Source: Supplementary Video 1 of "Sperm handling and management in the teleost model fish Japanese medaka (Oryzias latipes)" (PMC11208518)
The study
The authors collect sperm from male medaka (CAB strain, 6 to 9 months old) by abdominal massage or testes dissection, and compare activation solutions, housing conditions, short-term storage and cryopreservation, using sperm motility as the readout.

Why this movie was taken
It illustrates the computer-assisted sperm analysis (CASA, IVOS II system) used for the measurements. Sperm suspension is in a 20 µm deep Leja chamber slide. It is a single panel with software graphics over the camera image: motile sperm are marked by colour-coded tracks, static sperm by red dots. The paper does not give the meaning of each track colour or of the blue rectangle; the Hamilton Thorne logo is a software overlay. Track lines are already drawn in the first frame. The software counts a sperm as progressive if its straightness (straight-line over average-path velocity) exceeds 68%. Each analysed field was recorded as 30 frames at 60 images/s; this file has 25 frames, and its playback timing is not stated. There is no clock or scale bar. The collection method, solution and time after activation for this sample are not stated.

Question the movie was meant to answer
Which sperm in the field move, and what paths do they follow?

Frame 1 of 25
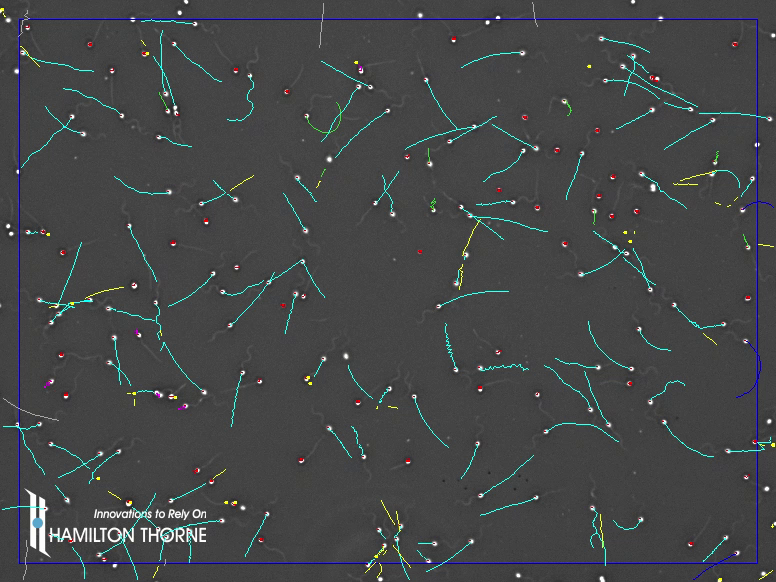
These are medaka sperm, each a small round head that shows bright, with a faint flagellum visible behind some of them. Teleost sperm generally lack an acrosome and reach the egg through a single opening, the micropyle, so fertilisation in open water depends on swimming. In freshwater fishes, sperm usually stay quiescent in the testis and start beating when a change in osmolality or ions at release triggers signalling to the axoneme. Dynein motors then bend the flagellum using ATP, supplied largely by a few mitochondria at the head's base. The analysis asks which cells have a working motor and how straight they swim.

The population is already mixed: many heads lie on one end of a long track, while sperm marked static are scattered among them, so neighbours in the same fluid differ in motility. The static cells may be unactivated, exhausted, damaged or stuck to the glass; one frame cannot tell. Most long paths are straight or gently arced, consistent with progressive swimming. A few curl tightly, suggesting an asymmetric beat or steering along a chamber wall, and some zigzag, probably from side-to-side head swing. Because the tracks are already drawn, they give the software's record of paths; movement itself must come from later frames.

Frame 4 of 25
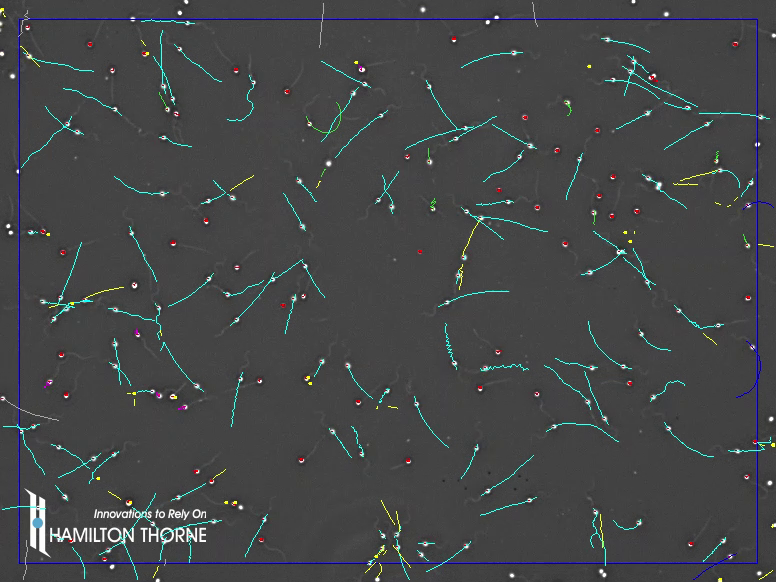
The motile sperm are swimming under their own power: heads advance along their paths in many directions, some opposite to one another, while sperm marked static hold position among them. Bulk fluid drift would carry both groups the same way. Wavy flagella trail several advancing heads, so these cells are probably pushed forward by bends travelling from head to tail tip, as dynein slides the axoneme's microtubules.

Each long track lies mostly ahead of its sperm: the software drew the whole path in advance, and heads began at its start. Motor output differs between cells. Straight swimmers cover roughly one and a half head widths, whereas some sperm on short, jagged paths barely shift. The tightly curling sperm advances about as far as straight swimmers, so its turning probably reflects beat asymmetry or wall contact rather than a weak motor. No static sperm visibly starts swimming.

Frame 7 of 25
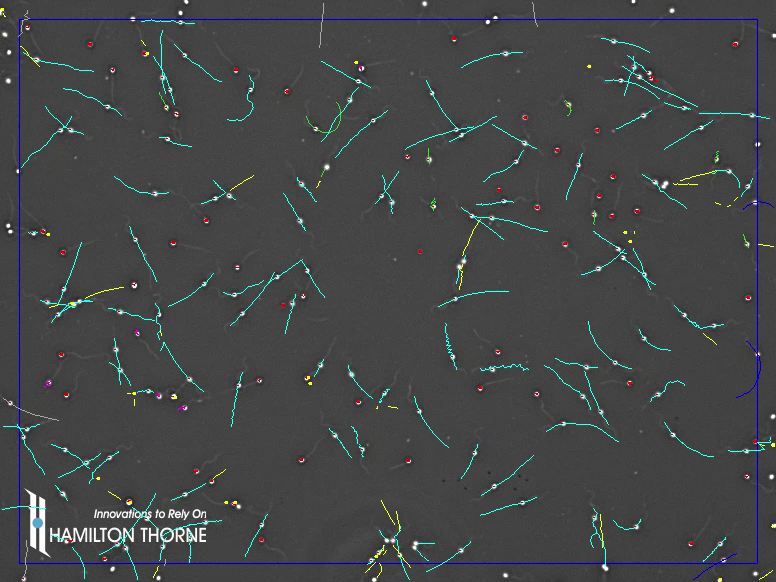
The swimmers keep a steady output: straight movers again advance a little over a head width, curved swimmers at least as far, and static sperm hold their places. If these are consecutive camera frames, only about 0.05 s has passed, too little to expect ATP depletion to slow the flagella.

Static does not always mean a silent motor. One sperm marked static in the lower left bends its flagellum, nearly straight at frame 4, into clear waves, yet its head hardly advances. It may be held to the glass, or its beat may be too weak to move it. Most other static sperm keep a straight or fixed-shape flagellum.

Neighbouring swimmers now meet. Two whose heads overlapped right of centre have separated along their own paths, so the encounter neither stopped them nor visibly turned them; they may have passed at different depths in the 20 µm chamber. Nearer the middle, two others converge almost head-on and nearly touch, outcome open. Both long-zigzag swimmers make clear headway, which fits a beating flagellum rocking the head sideways while driving it forward.

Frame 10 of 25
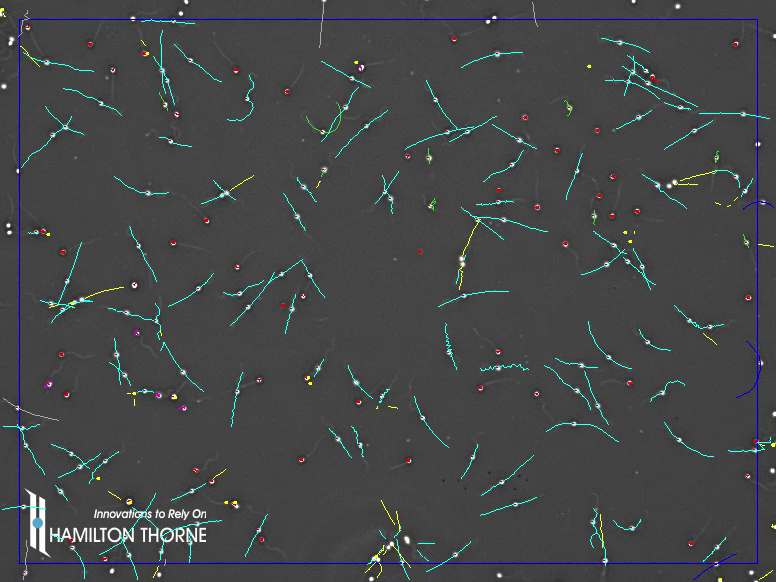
The sperm keep beating without visible slowing, and their motor output varies even among progressive cells. Most straight swimmers again advance a little over a head width, but one right of centre covers nearly twice that. It may have a faster or wider flagellar beat, or feel less drag from the chamber walls.

The pair that met earlier right of centre keeps moving apart in opposite directions, each on its original line, so passing caused no lasting deflection. The near-head-on pair by the middle slides past side by side: the overlapping heads stay visible as two lobes, and the one swimming up keeps to the left as it draws level and then moves above the other. That makes a crossing far more likely than a rebound.

Near the upper right, two touching heads moving the same way have come apart, and their tracks begin only about where they separate. Gaps at such contacts are therefore lost identity, not paused swimming. No static sperm starts swimming, although the one in the lower left keeps bending its flagellum in place.

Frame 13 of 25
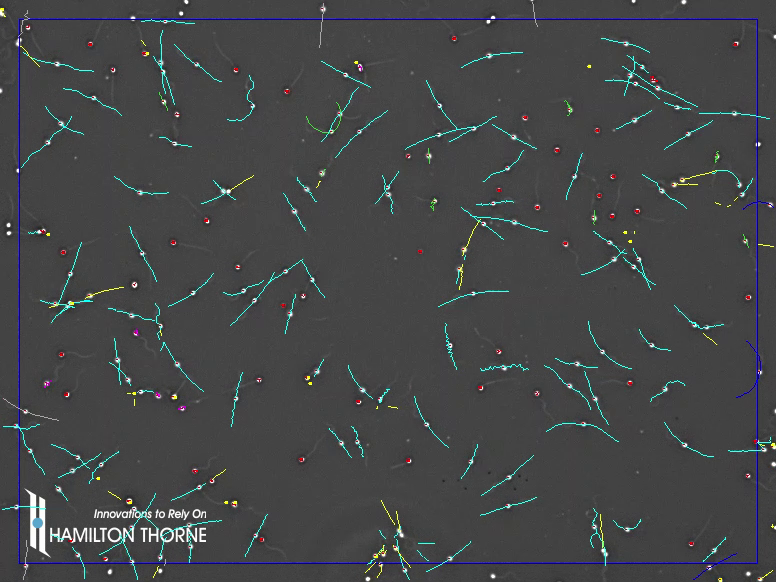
Speed and direction are behaving as separate properties of these sperm. The sperm on the U-shaped track left of centre rounds its bend, and the tightly curling one farther left follows its hook, each advancing somewhat farther along its path than a typical straight swimmer. Their flagella therefore probably still deliver ordinary thrust, with an asymmetric beat or the nearby wall turning the cell. Such curved paths lower straightness without lowering speed along the path. Another hooked swimmer on the right covers only about half as much, so some curved cells may also have weaker propulsion.

The pair by the middle has moved well apart. The sperm that came up fast leaves upward just as fast, along nearly its old heading, and the slower one goes on down, which confirms that they passed each other. Farther right, two other swimmers close on each other without yet meeting.

Several sperm on short tracks are creeping rather than only jiggling: since frame 1 they have gained one to two head widths, suggesting a weak beat or strong drag. Static cells stay put.

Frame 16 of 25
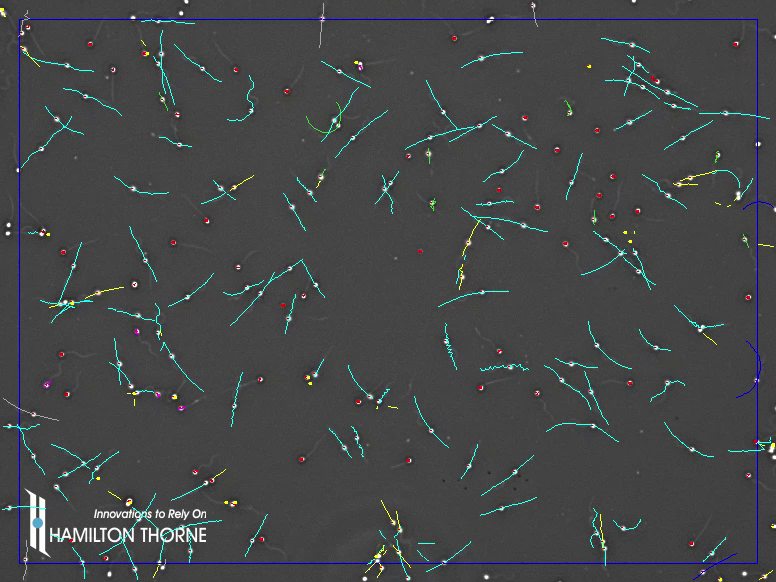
The swimmers hold their pace, and repeated crossings now show how little one sperm's course depends on its neighbours. Left of centre, two heads that overlapped have parted along different lines. One continues up a track that starts at the overlap, in line with a track ending there, and both keep the speeds they had before. This is probably one sperm passing its neighbour and being given a new identity, so contacts can split one swim into short paths without the flagellum stopping.

The two swimmers closing on each other farther right are now touching, the hooked swimmer near the right edge has met another sperm, and the U-track sperm comes alongside a straight swimmer. Whether any of these contacts deflects them is still open.

Both long-zigzag sperm have so far made about four-fifths of the net progress of a typical straight swimmer, although their rocking heads trace a longer path. Their motors are therefore probably not weak; more of the motion goes into side-to-side yaw. Static sperm stay put, and none visibly starts swimming.

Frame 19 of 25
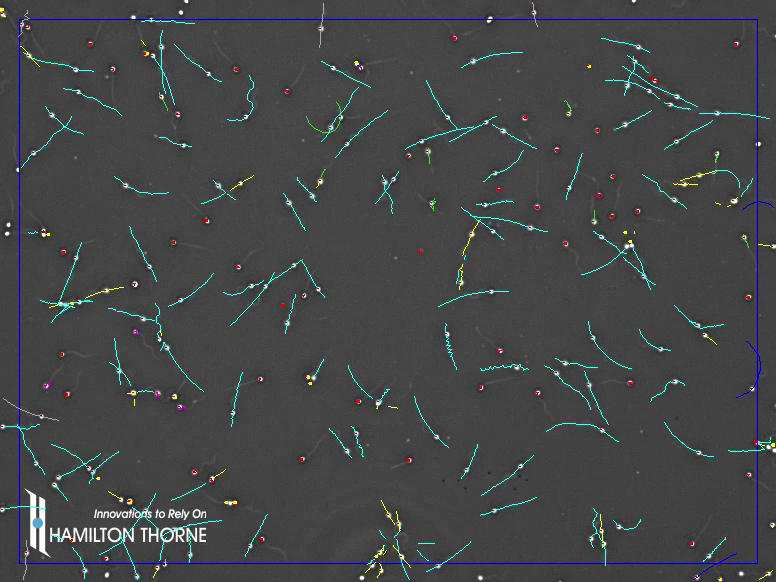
The contacts left open earlier are resolving. Most sperm come out close to their original headings, so each mainly follows its own flagellar drive, but contact can turn a cell. Of the two that touched farther right, the faster continues down and right on a fresh track in line with its approach. The slower, which had been swimming almost straight left, now heads up and left, about 45° off its old course, at much the same speed. It was probably pushed aside by the other cell's head or tail, or by the flow around it. The U-track sperm goes on up its curve as the straight swimmer moves down the opposite way, so its turning does not come from that encounter. In the lower left, a swimmer draws clear of a static sperm, which stays put and is probably held to the glass or lies at another depth.

Near the right edge, the hooked swimmer and its partner still overlap and shift together down and left. Similar headings would keep them close without adhesion. Another pair right of centre has just converged, outcome open. Swimmers elsewhere keep their pace; none visibly stops, and no static sperm starts swimming.

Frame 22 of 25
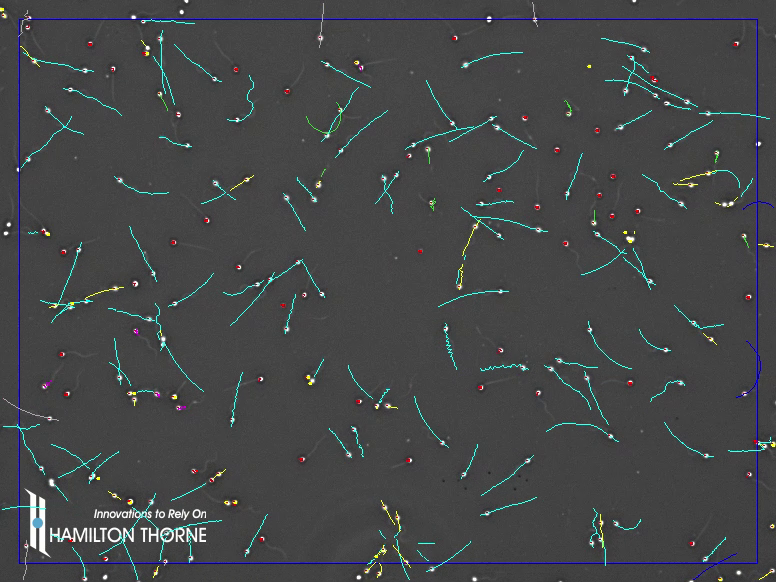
The swimmers still show no visible loss of motor output: straight movers and the tightly curling sperm again advance at least a head width, while the two zigzag swimmers gain slightly less.

The overlapping pair near the right edge has come apart into two heads. One pulls ahead at about the hooked swimmer's earlier speed, its direction still bending clockwise, while the other follows more slowly, as its partner did before contact. The leader is therefore probably the hooked swimmer: the two kept their own propulsion through the overlap, and lasting adhesion is unlikely.

The converged pair right of centre merges into one spot, then shows two heads again as both move up, which fits crossing paths although they still touch. In the lower middle, two heads that overlapped have separated, one continuing onto a new track in line with its approach. At this size viscosity swamps inertia, so any sperm clear of contact goes where its flagellum drives it.

New contacts form left of centre and in the lower left, outcomes open. No static sperm starts swimming, although the one in the lower left still sends bends along its flagellum.

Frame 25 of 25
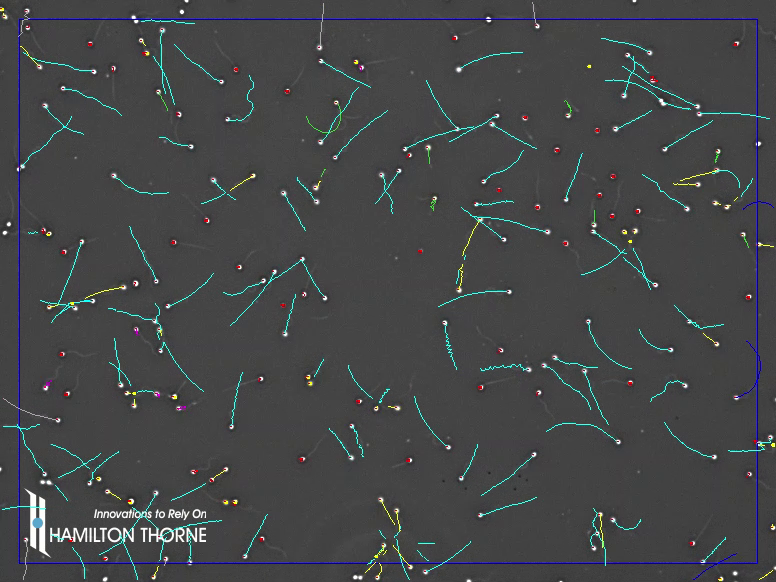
The sperm population ends the movie divided much as it began. Swimmers are still propelled at a steady pace and now reach the far ends of their drawn tracks: straight movers and the tight curler gain at least a head width, the zigzag swimmers about four-fifths as much as the straight ones. Static sperm hold position apart from a slight shared drift, under half a head width over the whole movie.

The pair right of centre has fully parted into two heads diverging upward, which supports crossing rather than adhesion. Near the right edge, the faster sperm widens its lead. Farther right of centre, the sperm turned by its earlier meeting swims left again, parallel to its approach but about a head width to one side, so that push was brief. Left of centre, the merged pair has split in opposite directions; in the lower left, two overlapping heads separate while both shift left. Two opposed swimmers in the upper right have just overlapped, so that outcome is unseen.

At 60 images/s, the whole file spans only about 0.4 s. It therefore reports which sperm were travelling at that moment; it cannot show motility declining with time, or why the static sperm are not swimming.

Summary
Medaka sperm swim by beating a flagellum, whose bends are driven by dynein using ATP. In most freshwater fishes this motor switches on at release, when the surrounding osmolality or ions change (PMC13565002). If the frames are consecutive at 60 images/s, the movie covers about 0.4 s of an already active sample. Static and swimming sperm lie mixed from the start. By frame 7 (0.1 s), heads are advancing in many directions while static cells stay put, so cell propulsion, not bulk drift, moves them. Straight swimmers cover roughly eleven head widths by frame 25 without slowing, and the U-track sperm travels slightly farther along its bend. The long-zigzag swimmers make nearly nine-tenths of typical net progress. Sperm meet repeatedly from frame 7 onward. Resolved meetings mostly look like crossings in which each cell keeps its speed and heading, probably at different depths; one sperm is briefly turned by about 45° (frames 16 to 21), then resumes its direction. No static sperm starts swimming, but at least one bends its flagellum in place. The span is too short to reveal ATP exhaustion, and medaka sperm may tire slowly: some were reported still motile after a week in chilled balanced salt solution (PMC11075172).

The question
The movie answers this clearly for isolated sperm and partly for crowded ones. Comparing frames 1, 7, 13, 19 and 25 shows about 100 sperm travelling along straight, arced, hooked or zigzag paths, with static sperm holding position among them. The tracks were drawn in advance, but the heads follow them, which confirms the paths. The U-track sperm shows that motile does not mean progressive: by frame 25 it lies only about half its path length from its start, probably below the 68% straightness limit. Where sperm overlap, as in frames 16 to 22, identities can be lost and one swim split between tracks, though speed and heading often show who is who. Causes of immobility remain unanswered.

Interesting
1. Curved swimmers turn in both senses: the U-track sperm turns counterclockwise, and of the clearly curved paths roughly a dozen run clockwise and eight counterclockwise. In bull sperm that do not roll, an asymmetric beat gives circular paths, and an occasional roll flips the turning sense (PMC8387022). Medaka sperm may likewise differ in which side faces the glass, or swim at opposite walls. The turning is clear; the cause is a guess. Focusing on each wall while tracking would test it.

2. Both long-zigzag heads trace a path about a third longer than the typical swimmer's, yet make slightly less net progress. Their flagella are therefore probably not weak but spend more motion on head yaw. Two cells are few, and 60 images/s may undersample the beat. High-speed imaging of flagella would measure beat frequency and amplitude.

3. Between swimming and static there are intermediates. Several short-track sperm creep steadily, one above centre by about three head widths by frame 25. One sperm marked static in the lower left sends bends along its flagellum yet shifts only about a head width, while most static sperm keep a straight or fixed flagellum. The bending and creep are fairly certain; a weak beat, wall drag or tethering could each explain them. Measuring beat and ATP, and using non-stick chambers, could separate these.

